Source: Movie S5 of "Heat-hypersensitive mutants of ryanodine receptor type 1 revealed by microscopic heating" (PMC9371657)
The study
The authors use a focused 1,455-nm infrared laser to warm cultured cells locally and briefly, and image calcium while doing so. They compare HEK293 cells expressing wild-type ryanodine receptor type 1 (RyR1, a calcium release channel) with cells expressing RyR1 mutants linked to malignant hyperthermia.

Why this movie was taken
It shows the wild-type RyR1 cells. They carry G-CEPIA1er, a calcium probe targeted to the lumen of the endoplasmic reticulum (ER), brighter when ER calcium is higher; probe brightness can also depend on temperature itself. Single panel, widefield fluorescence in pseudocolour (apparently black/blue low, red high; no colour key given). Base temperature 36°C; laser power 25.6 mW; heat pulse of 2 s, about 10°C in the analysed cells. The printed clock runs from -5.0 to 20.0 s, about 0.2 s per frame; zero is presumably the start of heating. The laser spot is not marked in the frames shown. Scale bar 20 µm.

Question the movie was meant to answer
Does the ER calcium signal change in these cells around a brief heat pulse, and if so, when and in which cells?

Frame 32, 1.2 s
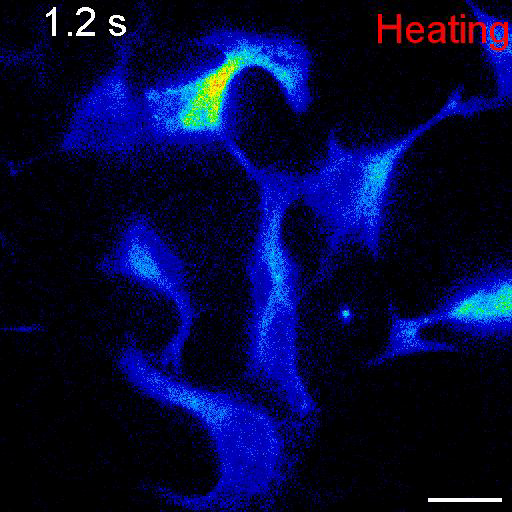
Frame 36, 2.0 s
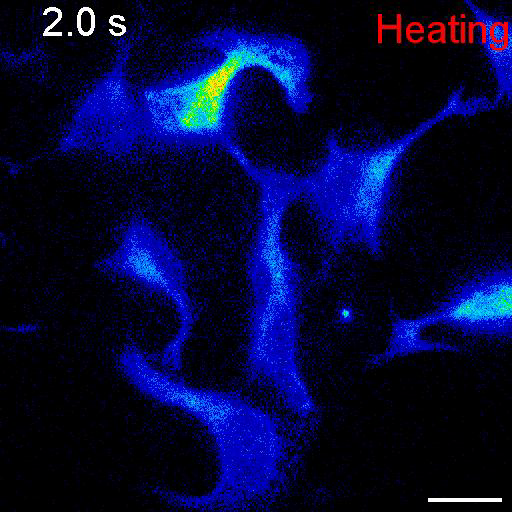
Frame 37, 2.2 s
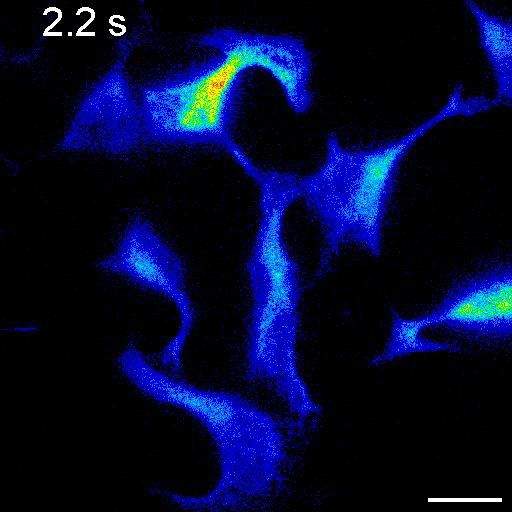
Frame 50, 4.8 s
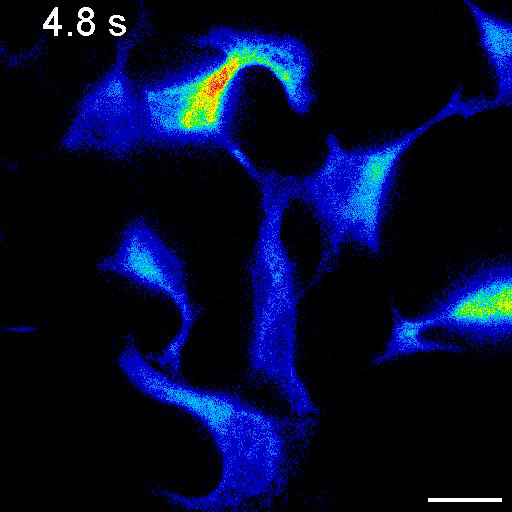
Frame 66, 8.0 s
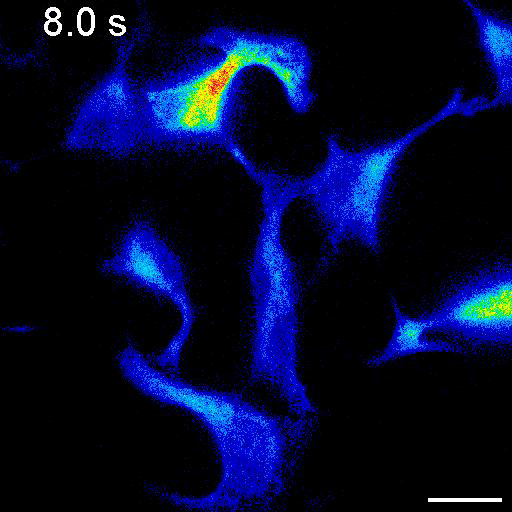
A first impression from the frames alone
ER calcium falls after the heat ends, not visibly during it, in cells carrying wild-type RyR1. Frames: all cells dim with heating and rebound promptly from frame 37. Three warmed cells then turn down while cooling (from about frames 39, 40 and 43) and reach lows near frames 46, 55 and 71, while the large bright cell and the far cells stay nearly level. Thermal dimming and bleaching cannot produce a fall in cooling cells with steady neighbours. Established: SERCA uptake slows on cooling, and heat pulses release ER calcium through IP3 receptors in other cells. Inference: the cooling step may be the effective trigger, with SERCA slowing before channels close or cytosolic calcium left from the pulse setting off calcium-induced release. Alternatively, release began during heating and only became visible as the dimming lifted. The background describes warming as the stimulus, so release timed to the off-step deserves a test.

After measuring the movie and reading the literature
Calcium store empties after a brief heat pulse
After a two-second heat pulse, the calcium stores of three of the cells nearest the laser brighten as they cool and then drain for a few seconds, a response the source paper already plots and explains; this movie cannot tell whether the draining started during the heat or with the cooling.

Three of nine measured cell regions behave as the reader said. All nine dim when the laser comes on and brighten after it goes off. The small branched cell then turns down after frame 38 and bottoms at 45, the central column turns at 39 and bottoms at 54-55, and the broad neighbour turns at 41 and bottoms at 72-74. Five regions farther from the spot show no comparable second fall. A fourth near cell, at the right edge, sags without recovering, but it also moves 7-8 pixels. Drift does not explain the main effect: the column hardly moves and has the deepest dip.

What this movie cannot test is the cause. Pulse length is fixed, no calcium-insensitive probe is shown, and no channel is blocked. Loss of ER calcium after the pulse is well supported, because the paper reports that the dip is much smaller after thapsigargin. Whether the trigger is heating or cooling is not settled here. I first argued that the 25-32% shortfall at the rebound showed release had begun in the heat. The added check cut that down. Cooling has a tail (Fig. 1C) and far cells recover gradually. After allowing for this, the shortfall at 2.6 s is 5-17% in the column, 9-20% in the branched cell, and about zero in the broad and right-hand cells. The two nearest cells lean to an earlier start; the other two do not. The paper's cytosolic traces at 36°C also divide, with some wild-type cells rising within the heating bar and the slower ones later. In the 24°C movies S3 and S4, rises came only after recooling. Both heating and recooling may contribute, as the authors say.

None of this is new. The paper's text describes this movie in the same terms: quenching, immediate recovery, then a second decrease about 5 s after the pulse. Fig. 4A marks it with arrowheads and Fig. S5 shows raw traces. A review I opened gives an account close to the reader's for HeLa and WI-38 cells, with SERCA and IP3 receptors reverting when the heat ends. Nor need the channel be the introduced RyR1: uninduced cells burst to a similar size at 36°C, although ryanodine suppresses the wild-type burst much more than the uninduced one, and 2-APB suppresses both. The observation is confirmed and already published, and the cooling-trigger idea is already in print. It scores low.

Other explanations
1. Recooling is the sole trigger (a form of the reader's inference). For: no corrected shortfall in the broad cell; in S3 and S4 cytosolic rises appear only after recooling at 24°C; recooling bursts known in HeLa and WI-38. Against: corrected shortfall in the branched cell and column; fluo-4 rise inside the heat bar in some WT cells at 36°C. About 30% as sole trigger; as a contributor, likely, and stated by the paper.
2. Thermal quenching or bleaching only. Against: second fall with steady neighbours and partial recovery; thapsigargin effect in the paper. Under 3%.
3. Movement or defocus. Broad shifts about 5 px, branched about 6 px, bright right 7-8 px; the column has under 0.5 px net shift and the deepest dip. Under 3% for the column; may contribute to the bright right sag.
4. Calcium-induced release from calcium left after the pulse. Compatible with either onset; untested.

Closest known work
Nearest: PMC9371657 (source; opened): same movie, same second decrease, same quenching argument, recooling named as contributor. Nothing in the observation is left as new; only my inconclusive onset test is additional.
PMC8921355 (review; opened): a 2 s heat pulse gives HeLa cells a cytosolic calcium decrease in heat and an overshoot after it (Tseeb 2009), WI-38 similarly (Itoh 2014), IP3-receptor dependent; proposes that flux reverses at the end of heating as SERCA and IP3 receptors return to pre-heating states, with rapid cooling contracture as precedent. Same timing and close to the reader's mechanism; differs in probe (cytosolic) and cells. The Tseeb and Itoh originals were not found and not read.
PMC5560802 (listing only, not opened): heat-induced RyR leak in C. elegans muscle.

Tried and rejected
First version's claim that a 25-32% rebound shortfall shows release in the heat: weakened by my own check, since gradual thermal recovery accounts for much of it. Intensity-matched bins (recovered/base 0.60 column, 0.82 broad, 0.83 bright right, 0.965 far) do not correct for that either, so they no longer count as onset evidence. Dating onset from the slope in heating: rejected, all nine regions keep dimming and IR scatter raises background. The a check correction assumes far cells share the near cells' cooling kinetics; far templates differ (recovered fraction 0.47-0.76 at 2.6 s, scatter affecting dim cells). Scale calibration from pixel noise failed. The bottom-left mask dip in a check is contamination from the column; the top-right cell was dropped because the 'Heating' label overlaps it. The first script failed on an import.

